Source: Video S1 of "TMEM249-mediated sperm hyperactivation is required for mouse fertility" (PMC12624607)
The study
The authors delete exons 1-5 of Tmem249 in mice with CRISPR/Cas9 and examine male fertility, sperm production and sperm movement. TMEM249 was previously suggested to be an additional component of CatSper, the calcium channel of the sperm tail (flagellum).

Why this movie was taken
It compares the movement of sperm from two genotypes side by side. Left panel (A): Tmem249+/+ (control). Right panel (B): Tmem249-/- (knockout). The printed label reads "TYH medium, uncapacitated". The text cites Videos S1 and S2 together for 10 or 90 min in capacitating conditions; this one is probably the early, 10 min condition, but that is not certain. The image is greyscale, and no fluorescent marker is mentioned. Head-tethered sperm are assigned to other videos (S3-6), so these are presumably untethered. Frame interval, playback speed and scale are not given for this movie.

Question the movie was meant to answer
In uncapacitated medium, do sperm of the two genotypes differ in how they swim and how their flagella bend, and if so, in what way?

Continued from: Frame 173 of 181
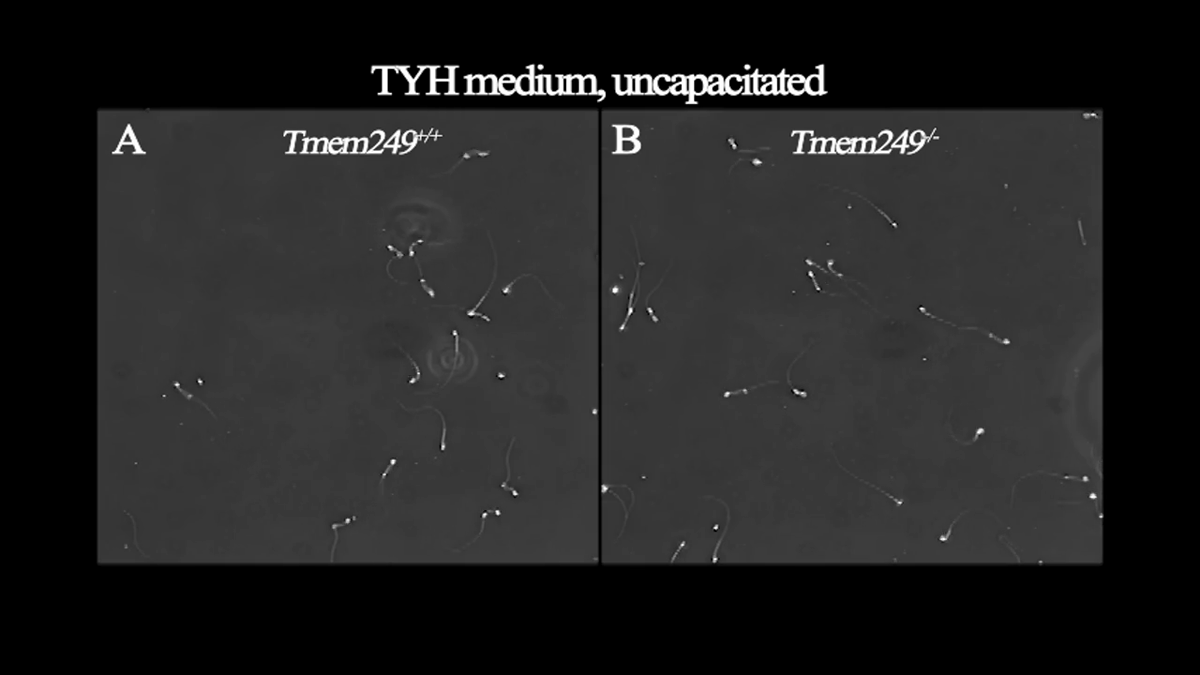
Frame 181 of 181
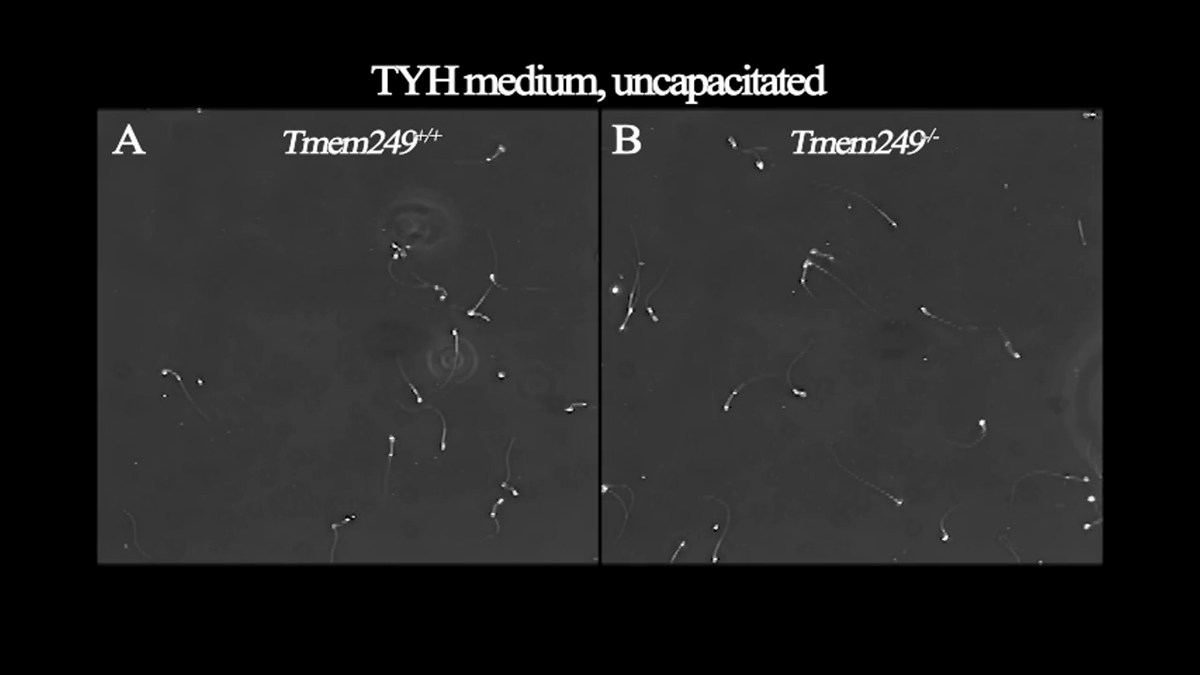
Sperm of both genotypes are still beating as the movie ends, with dynein-driven bends powering uncapacitated swimming. The downward control opens its curl, straightens and hooks to the opposite side while advancing, again fitting alternating sliding or some cell roll. The newcomer swimming upward, by contrast, mostly hooks one way between straight phases. Another control enters head-first from the edge beside the divider, and one flexes against the still, curled sperm it has run into.

The far-side knockouts keep turning in opposite senses, the upper sweeping downward and the lower upward. The lower inner knockout rounds toward downward on its circle. The wide-arcing cell moves past the still sperm's tail, and the cell circling clockwise brings its head up to that still sperm's head.

Across the movie, TMEM249 is dispensable for basal beating and thrust, but all five translating knockouts circle or arc in one fixed sense: two clockwise and three anticlockwise, from about three-quarters of a turn to nearly four. Most controls cross the field almost straight. This fits a CatSper-related loss of rolling seen in other work [PMC10055175], already expressed under uncapacitated conditions. The movie cannot show whether hyperactivation also fails.

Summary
Dynein motors slide microtubules along the axoneme, and switching between opposing sides bends the flagellum to push sperm head-first. Frame interval is unknown, so times are frame numbers. Both genotypes beat from frame 1 to 181; each also contained still cells. Most controls swim almost straight: nine followed for about 50 frames or more kept 98% or more of their path length as net distance, repeatedly hooking to both sides (for example frames 20–48 and 122–181). Contacts near frames 75–85 and 112–134 did not stop their motors. All five translating knockouts instead turn steadily from the start. Four trace circles of about 1.8 to 3.7 laps and one a wide arc of at least three-quarters of a turn, each in a fixed sense. Two more pivot about nearly fixed heads. Median path speeds overlap (knockouts about 0.9 of controls). TMEM249 is therefore dispensable for basal beating and thrust, but not for a straight course in these cells.

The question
Yes, they differ, in path rather than in ability to swim. Before capacitation, knockouts circle in place while most controls progress. The likely cause is that the knockout beat keeps a one-sided bias that is not averaged out by rolling. In the wide-arcing cell nearly all deep hooks fall on the outside of its arc, whereas in most controls hooks divide roughly equally between sides. In other work, sperm lacking this same protein circle because they cannot roll [PMC10055175], and rolling lets an asymmetric beat yield a straight path [PMC4354980, PMC8387022]. Rolling is not resolved here, and two knockouts bend too shallowly to score. Controls are not uniform: one loops through most of a turn, and a few veer. Cell numbers are small, and frequency and absolute speed cannot be measured. Hyperactivation is not tested.

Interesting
First, the circling appears although the medium is labelled uncapacitated, so the channel complex may already support rolling at baseline, or the cells may have begun to capacitate. Knockouts also circle in the companion capacitated movie. Confidence is high for the circling, moderate for lost rolling. High-speed imaging of head orientation in both genotypes, without bicarbonate, would test this.

Second, two translating knockouts circle clockwise and three anticlockwise, neighbours in opposite senses throughout, which rules against a shared current. In other work, non-rolling mouse sperm turn in the sense set by which side of the head faces the viewer [PMC4354980]. Confidence is high for the senses, moderate for the cause. Scoring head hook orientation against turning sense would settle it.

Third, the looping control switches the side of its hooks (near frames 14, 98 and 115), and its turn briefly reverses around frames 93–102. Sparse rolling could do this, so wild-type cells that roll rarely may resemble knockouts. Confidence is moderate for the switches, low for the mechanism. Longer tracks pairing roll events with turning would show whether circling ends at each roll.

